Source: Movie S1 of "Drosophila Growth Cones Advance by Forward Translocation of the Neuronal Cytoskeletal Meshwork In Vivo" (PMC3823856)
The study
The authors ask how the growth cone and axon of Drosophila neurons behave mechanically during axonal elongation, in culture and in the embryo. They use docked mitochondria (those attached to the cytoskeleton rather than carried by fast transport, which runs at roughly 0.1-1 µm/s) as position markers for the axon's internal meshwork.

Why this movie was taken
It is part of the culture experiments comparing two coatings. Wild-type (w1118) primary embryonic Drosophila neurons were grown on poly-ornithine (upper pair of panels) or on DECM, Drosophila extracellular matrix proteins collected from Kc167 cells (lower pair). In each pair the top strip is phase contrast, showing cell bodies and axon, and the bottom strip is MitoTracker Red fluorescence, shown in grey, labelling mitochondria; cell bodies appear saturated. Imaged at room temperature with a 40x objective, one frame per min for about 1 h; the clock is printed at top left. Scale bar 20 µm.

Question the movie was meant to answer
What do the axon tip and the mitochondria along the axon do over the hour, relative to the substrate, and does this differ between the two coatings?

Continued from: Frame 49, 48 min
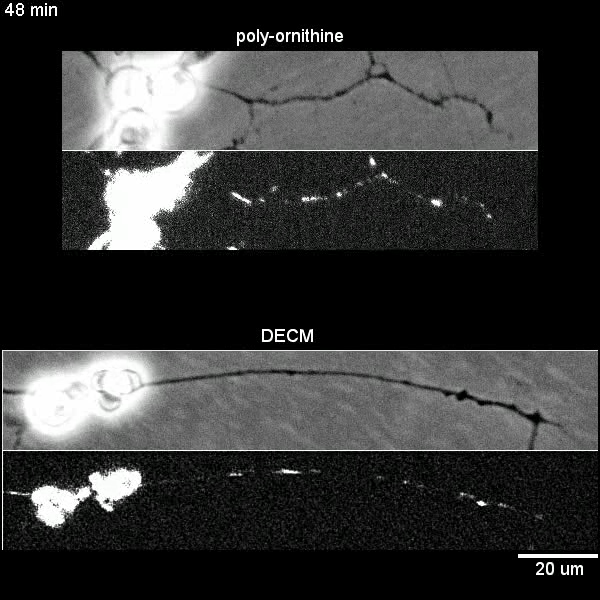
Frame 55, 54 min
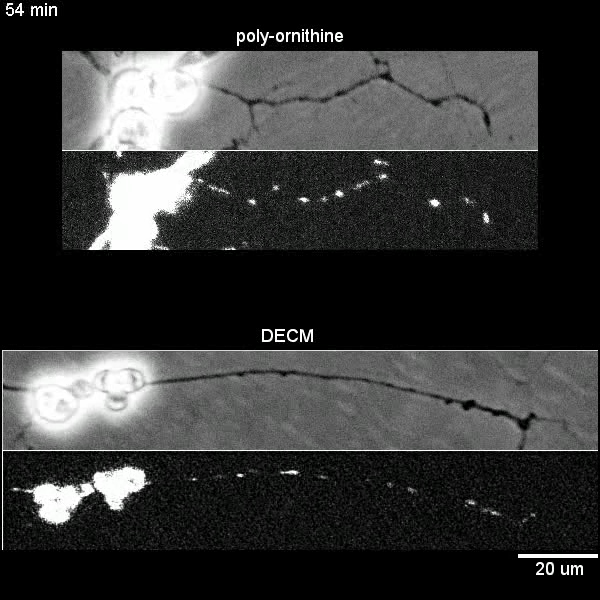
On DECM the distal axon is gathering in on itself as the growth cone loses ground. The bulge and nearby mitochondria creep about 2 µm forward and a similar distance sideways, while the node beyond withdraws 2–3 µm, most clearly in the last minute. The segment between them therefore shortens by about 4 µm and looks thicker and more crowded, probably through actomyosin contraction as the outer attachments weaken: the process ahead thins and the downward one is displaced backward. From 49 min a new lateral filopodium rises from the shaft just behind the node, opposite the downward process, and by 53 min its base has shifted onto the node. The mid-shaft swelling stays within about 1 µm, so the forward creep belongs to the distal shaft; cytoplasmic flow could contribute. Nearer the cell body, a persistent mitochondrion moves about 1.5 µm toward that still middle as the cell-body edge moves 1 µm, while others come and go too irregularly to be anything but motor transport.

On poly-ornithine the branch and spur-base mitochondria stay fixed. The faint outer process disappears, but the terminal thickening elongates 2–3 µm and its mitochondrial signal becomes compact and bright by 54 min, so the growth cone consolidates on a stationary shaft.

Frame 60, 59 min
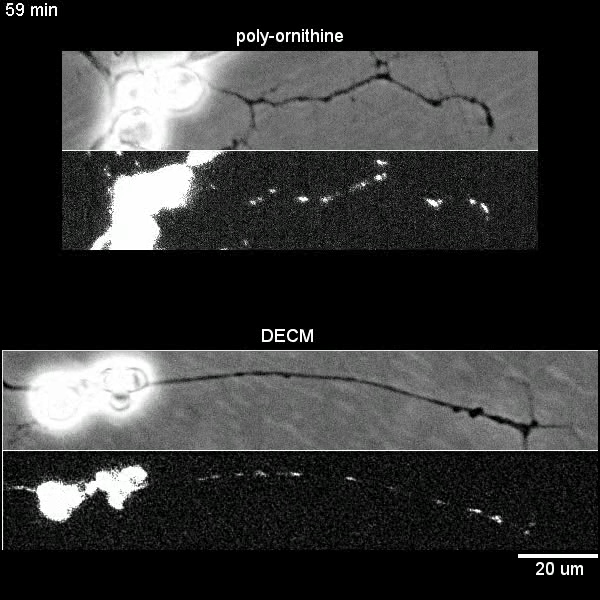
On DECM the distal axon continues its slow forward creep while the growth cone stops retracting. The bulge and the mitochondria in and just behind the node-ward cord move together about 1.5 µm tipward and 2 µm sideways, whereas the node moves mostly sideways, so the segment between them shortens by roughly another 1 µm. Shared movement favours advance of the meshwork, partly compacting behind a held tip. The mid-shaft swelling shifts under 1 µm, so the gradient along the axon persists. The lateral filopodium that had come to arise from the node darkens by 57 min and extends opposite the downward process, while the forward process persists: several attachments probably share the load. More proximal mitochondria rearrange, probably by motors.

On poly-ornithine the branch and spur base stay fixed. The tip holds its reach to within about 1 µm and stays thick, but its mitochondrion withdraws about 2.5 µm and elongates, so that mitochondrion is not firmly docked. Near the cell body, a mitochondrial line disappears within a minute as signal appears farther out, suggesting rapid outward transport through a stationary shaft.

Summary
Each axon lengthens through its growth cone, which extends filopodia, probably pulls on their attachments and fills some of them to make new axon, while motors redistribute mitochondria along the microtubules. On poly-ornithine, the growth cone adds roughly 15 µm of curved axon beyond its original terminal thickening. It makes a thin segment at 17 min, loses some of it at 23 min, admits a mitochondrion by 29 min, hooks over from 39 to 41 min, and gains little afterwards. The branch and old thickening stay within 1–2 µm.

On DECM, the growth cone lengthens one filopodium from 18 min, turns it into axon by 27 min, and forks by 33–34 min. Its node ends about 24 µm from the starting tip, much of that sideways. The distal shaft creeps forward with it for most of the hour. The distal bulge moves about 19 µm along the axon, slowly at first and then at roughly 0.35 µm/min from 12 min on, and a smaller swelling nearer the cell body moves about 12 µm after 28 min, fastest from 42 to 45 min. The mid-shaft swelling stays within 1–2 µm. Structures at the tip gain ground less evenly, so the segment behind the node compacts at 54 and 59 min.

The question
Largely answered for these two axons. On poly-ornithine the tip advances while the old thickening, the branch and a mid-shaft mitochondrion (from 15 min on) drift by no more than about 2 µm, so that axon lengthens by growth at its end. On DECM the distal swellings and several mitochondria move forward together at about 20–25 µm/h while mid-shaft markers move under 3 µm/h, so the distal meshwork is carried forward and the shaft between must stretch. Chick sensory axons growing at 24 µm/h carry docked mitochondria at about 18 µm/h (PMC5544698), a similar pace. The comparison has limits. There is one axon per coating, the DECM bulge has two bumps from about 20 to 27 min, which blurs its identity, sideways swinging mixes with advance, and motor transport hides many docked mitochondria.

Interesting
First, on DECM the axon's exit from the cell body moves about 5 µm toward the stationary mid-shaft swelling (0 to 59 min), and a mitochondrion in the proximal shaft moves about 4 µm the same way (30 to 59 min). The proximal shaft apparently shortens while the distal part lengthens. Actomyosin contraction could draw the soma forward; rolling of the clumped cells could shift the exit but explains the mitochondrion less well. Confidence is moderate for the movement, low for the cause. Inhibiting myosin II, or cutting the neurite on the clump's far side, would test it.

Second, on poly-ornithine new axon forms by 17 min, but a mitochondrion is first clearly detected inside at 29 min. Tip building may therefore precede microtubule invasion and organelle supply. Confidence is moderate; dim mitochondria could be missed. Imaging tubulin or EB1 with mitochondria would show the order.

Third, on poly-ornithine mitochondria hold for long periods at the branch and old thickening as others travel. These may be local anchoring or energy-supply sites. Confidence is moderate for the stalling, low for its function. Tests include syntaphilin-like anchoring perturbations, actin disruption and local ATP sensors.

